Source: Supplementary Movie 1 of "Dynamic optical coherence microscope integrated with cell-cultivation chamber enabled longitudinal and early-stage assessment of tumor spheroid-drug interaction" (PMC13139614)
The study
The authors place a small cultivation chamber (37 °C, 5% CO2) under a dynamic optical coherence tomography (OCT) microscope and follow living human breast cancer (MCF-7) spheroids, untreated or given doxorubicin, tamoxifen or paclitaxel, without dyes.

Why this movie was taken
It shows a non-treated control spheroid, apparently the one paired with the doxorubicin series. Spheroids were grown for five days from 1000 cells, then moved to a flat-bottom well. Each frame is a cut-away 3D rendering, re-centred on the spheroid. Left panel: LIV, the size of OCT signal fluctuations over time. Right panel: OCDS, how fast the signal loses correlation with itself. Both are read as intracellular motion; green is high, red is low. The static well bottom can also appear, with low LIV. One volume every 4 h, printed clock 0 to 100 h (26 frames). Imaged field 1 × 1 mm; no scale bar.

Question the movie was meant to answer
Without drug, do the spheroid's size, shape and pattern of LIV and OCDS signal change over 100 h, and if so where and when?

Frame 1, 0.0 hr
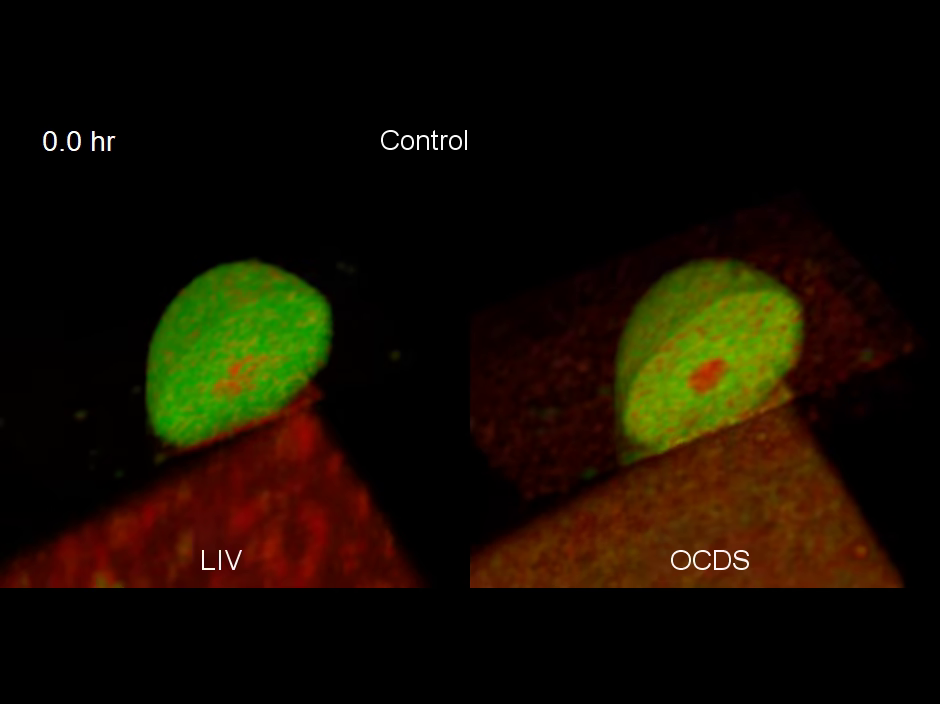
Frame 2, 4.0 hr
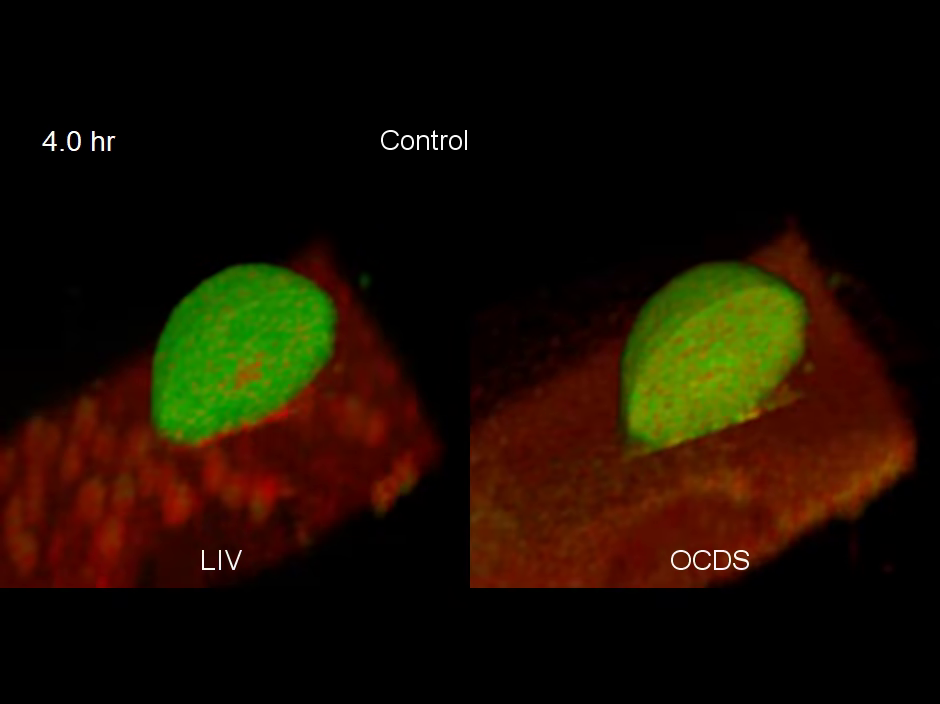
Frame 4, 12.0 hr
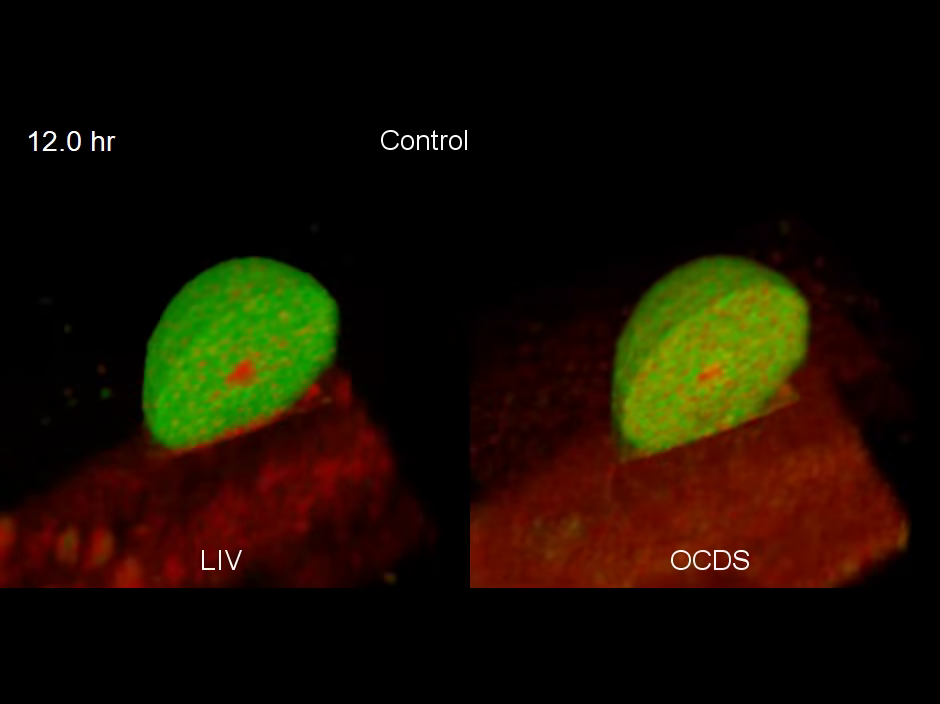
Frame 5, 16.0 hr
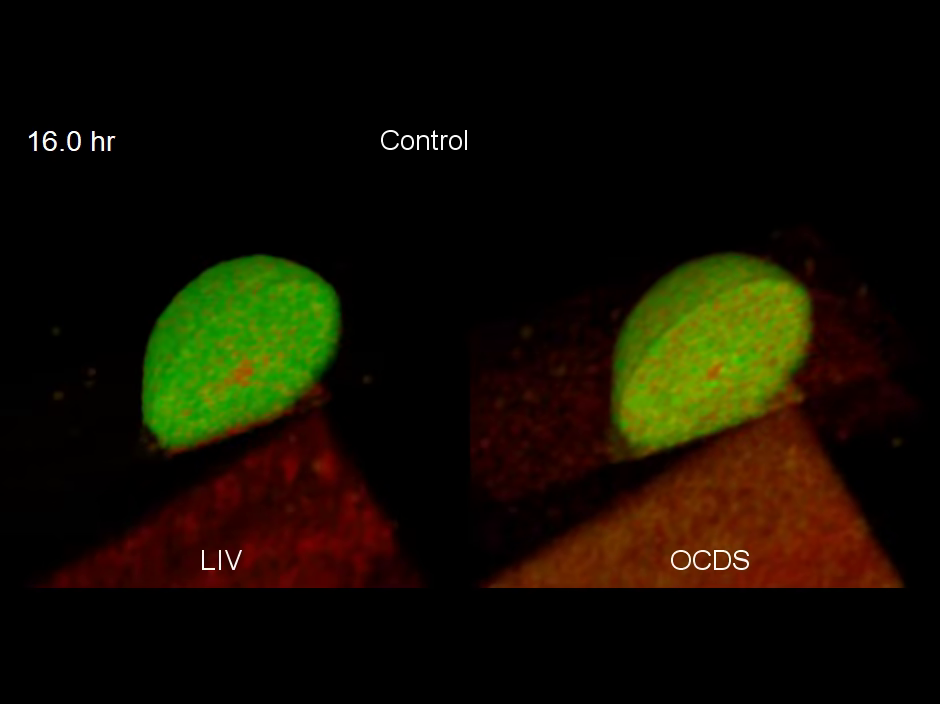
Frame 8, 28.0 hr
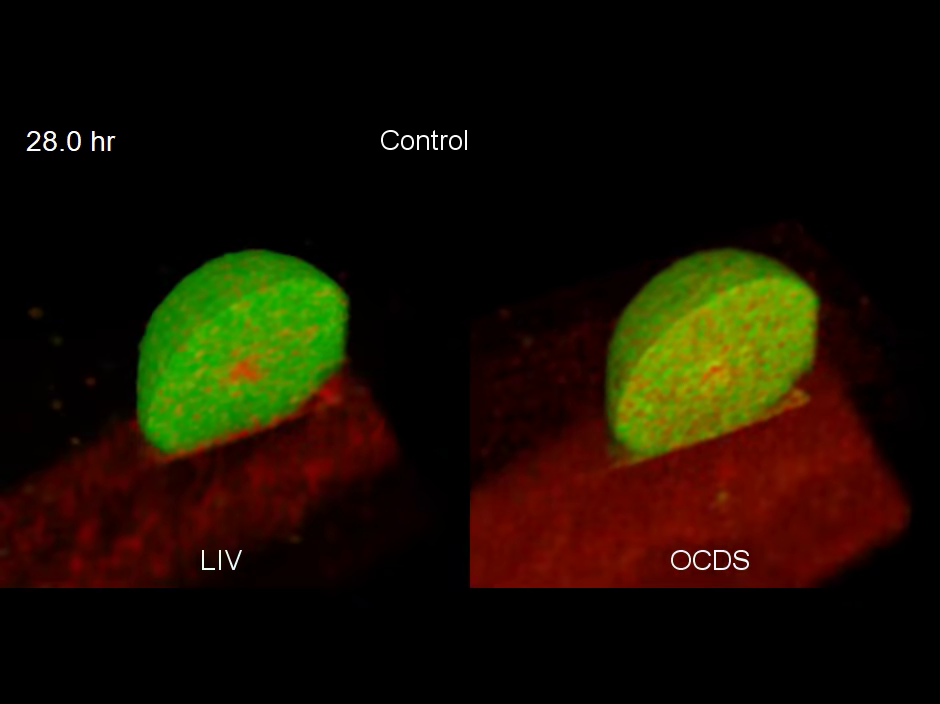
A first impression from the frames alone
The low-OCDS core disappears within 4-8 h, returns weakly, then re-forms firmly at 44 h while the LIV core persists. Seen: low OCDS is a compact central patch at 0 h, nearly absent at 4 and 8 h, weak at 12 and 36 h, scattered at 40 h, and compact again from 44 h. LIV stays low at the same site throughout. According to the earlier notes, two doxorubicin-treated spheroids of the study lose their low-OCDS core over the same first hours, so a simple missed cut or the drug is unlikely. Inference: if the first core were wholly dead tissue it should not regain motion, so some of its cells may have been reversibly slowed, for example by oxygen or temperature before or during transfer. The later core may then be a different state at the same place. A shared change in recording conditions could also explain the fading.

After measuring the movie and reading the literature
Spheroid's still core fades after transfer, then returns
In one untreated tumour spheroid, one optical measure of slow motion (OCDS) shows a quiet centre just after transfer that nearly vanishes within 4 h and re-forms by 44 h, while a second motion measure (LIV) stays low there; three drug-treated spheroids of the same series fade more slowly or only partly.

What could not be tested comes first: no raw OCDS, no environmental logs for these runs, no viability stain. The cause is therefore open, and the untreated case rests on one movie.

The observation holds in that movie. The centre is a compact low-OCDS patch at 0 h, close to its surroundings at 4 and 8 h, weak and variable to 40 h, and compact again from 44 h. OCDS contrast against same-size patches goes from -0.43 to -0.05 at 4 h and back to -0.33 at 44 h, while LIV contrast at that spot is -0.42, -0.42 and -0.52. The cut still passes through the core. Fading is not total: contrast is -0.14 to -0.28 at 12-36 h, and en face sections keep a small patch at 20 and 40 h.

Of five other movies, three start with an OCDS core, all doxorubicin-treated. All three fade partly within 16 h while LIV stays low, but none as fast as the control, and the 1 uM core rebounds fully at 12 h. A core re-forms clearly in the control and 0.1 uM spheroid only. The two other controls have no clear core to lose. The drug is thus not required, on the strength of one untreated movie and unmeasured Study-2 stills.

An instrument cause is unlikely but not excluded. The static plate's OCDS hue falls while the core rises, in four of four movies. Against this, display brightness of the control core drops, and one chamber record warms slightly after 4 h. Whole-spheroid OCDS low volume in controls shows no dip.

Time zero is 2 h after the drug and transfer step, so partial reactivation of slowed core cells is plausible. Yet OCDSl responds only to a band of speeds, and the authors show late cores with high swiftness. A rise with unchanged LIV could be a small moving fraction, living or not. 'Not wholly dead' is reasonable but unproven.

The paper has most of this. It reports for 10 uM doxorubicin that the low-OCDSl core vanished by 1.5 h and recurred, and for tamoxifen loss at 12 h and return by 35 h. Fig. 3 and S1 display the control's loss and return without comment in the passages read; controls are said to show no abnormal changes. What is left is modest: the same early core loss occurs in an untreated spheroid, so it should not be read alone as a drug transition. Four searches found no earlier untreated report.

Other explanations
1. Metric effect without revival (about 0.4). OCDSl responds to a specific velocity range, and the paper shows late control cores with high swiftness. For: LIV hardly changes; a small moving fraction, living or debris, could shift OCDS alone. Against: low LIV with low OCDS at 0 h looks more like stillness than fast motion. Not testable without raw data.
2. Recording change: drift, temperature settling, signal level (about 0.2). For: plate hue also changes over these hours (and rebounds to 0.16 at 16 h); core/face display brightness falls 1.25 to 1.09, confounded by colour map; one chamber record is at 35.2-35.5 C for about 4 h, then about 35.6 C, though another is flat at 37 C. Against: plate hue moves the wrong way; LIV contrast is unchanged; a similar sequence appears in Study-2 stills recorded without moving the probe.
3. Cut misses the core (about 0.05 as main cause). Against: the LIV core is in the same cut. For: 12 h rebound in both panels in 2 of 4; residual en face patch at 40 h.
4. Drug: not required, since the untreated spheroid shows the fastest loss, but this rests on 1 movie; drug may modify later behaviour.

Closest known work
Nearest, opened: PMC13139614 (source) reports the same sequence, OCDSl core lost before the LIV core and later returning, in a 10 uM DOX spheroid, and OCDSl loss and return with TAM. Left as new: one untreated spheroid does it too, measured at 4 h steps, so the sequence is not by itself a drug sign. PMC8606131 (opened at matching passages): MCF-7 spheroid at 25 C without CO2, every 4 h to 20 h; low-LIV core grows steadily; no early loss in passages seen. PMC10858208 and PMC10505213 (abstracts only): MCF-7 at 1, 3 and 6 days, too sparse for this. PMC11100290 (abstract only): spheroid oxygenation gradients. No paper on an early reversible OCDS core in untreated spheroids turned up in 4 searches; the source's aLIV/swiftness reference was not found.

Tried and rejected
Missed cut: rejected as main cause, LIV contrast -0.42 at 0 and 4 h. Added global decorrelation: plate hue falls 0 to 4 h in 4 of 4 (0.20 to 0.13, 0.17 to 0.14, 0.07 to 0.05, 0.15 to 0.06), but plate values are noisy later and the plate is a different depth. Face minimum as noise floor was discarded because it picks up the red rim near the plate; same-size patches were used instead. Neighbouring patches overlap, so z values are descriptive, not P values. Brightness as signal check is weak because colour mapping alters it. My first draft said 'fading in four' without stating that fast, near-complete loss is 1 of 4; narrowed. Not done: 30-min Study-2 movies (movie openings exhausted). The supplement text was opened before the pixel measurements, to identify movies.

